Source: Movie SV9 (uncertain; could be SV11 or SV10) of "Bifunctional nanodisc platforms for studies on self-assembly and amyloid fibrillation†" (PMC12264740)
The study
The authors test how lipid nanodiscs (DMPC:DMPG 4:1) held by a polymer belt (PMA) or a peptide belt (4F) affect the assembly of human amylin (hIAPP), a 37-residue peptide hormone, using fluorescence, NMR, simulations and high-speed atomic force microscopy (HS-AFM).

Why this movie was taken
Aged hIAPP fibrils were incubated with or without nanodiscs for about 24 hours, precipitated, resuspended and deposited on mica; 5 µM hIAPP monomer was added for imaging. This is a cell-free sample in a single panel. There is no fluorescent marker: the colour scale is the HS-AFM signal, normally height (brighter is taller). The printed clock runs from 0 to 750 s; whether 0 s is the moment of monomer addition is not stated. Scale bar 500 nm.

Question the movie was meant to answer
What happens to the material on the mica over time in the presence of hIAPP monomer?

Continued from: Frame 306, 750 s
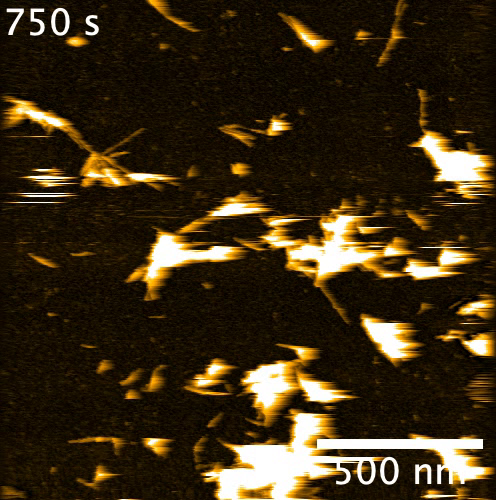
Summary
Human amylin (hIAPP) fibrils are stacks of β-strands whose ends can template docking of soluble peptide, and whose sides catalyse nucleation in bulk kinetics (PMC8591229). Here, aged seeds on mica meet 5 µM monomer. At 0 s they are short, separate fibrils and small clumps. Over 750 s the thin fibril below the central branched cluster and the crossed cluster's upper-right arm keep their lengths, but that cluster's lower-right arm gains about 30 nm, mostly between about 135 and 270 s. Loosely packed material rearranges: the fan-shaped bundle opens by 60 s and has extra downward rods at 330 s. Tall material builds up mainly on existing clusters: the lower-edge aggregate from about 195 s and again from 360–375 s, the block above it from 225 s, the branched cluster's core from 270–300 s, the rod below the thin fibril from 510 s, and the crossed cluster's arm and the branched cluster's right side after 645 s. From 300 s, separate pieces appear on clear mica, tens of nanometres long, and many persist. Much of the widespread thickening and doubling between 435 and 675 s came from a changing tip, because unconnected fibrils changed together.

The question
The movie answers this partly. The deposit gains pieces and height, mostly at clusters, while most traceable ends stay put. The gain survives when only sharp-tip scans are compared: the branched cluster's area at the top of the height scale rises from about 1,000 nm² at 0 s to 6,500 nm² at 360 s and 16,000 nm² at 735 s, while the thin fibril does not brighten. The seeds neither dissolve nor carpet the mica with long new fibrils. A bulk elongation constant (PMC8591229) implies roughly 2.5 peptides per second per end at 5 µM, or over 100 nm in 750 s, so the static ends are probably inactive or hindered by the surface rather than merely slow. The movie does not show whether monomer caused the gain, since preformed fragments could settle without it, and no monomer-free or nanodisc comparison of this field is present.

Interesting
First, one end advances. The crossed cluster's lower-right arm moves outward over several scans at about 0.2 nm/s, then stops, while its upper-right arm does not move. That pace suits peptide addition, but the outermost part is taller than the shaft, so capture or sliding of a fragment is possible. A short rod that appeared beside the branched cluster at 345 s may also lengthen, from about 55 to 75 nm. I am fairly confident of the arm's advance, less of the rod's, and least of the cause; length traces with labelled monomer would test it.

Second, tall material gathers on clusters while nearby thin fibrils stay low. Clusters may trap fragments or offer sites for secondary nucleation. I am fairly confident of the pattern, but not the cause. Comparing monomer-free buffer, monomer alone and monomer with a secondary-nucleation inhibitor would help.

Third, loose pieces come and go: one above the branched cluster vanished by 705 s, when the rod below the thin fibril also lost its foot. Weak surface attachment or tip force could explain this. Confidence is moderate; varying imaging force and salt, and re-imaging unscanned areas, would separate them.

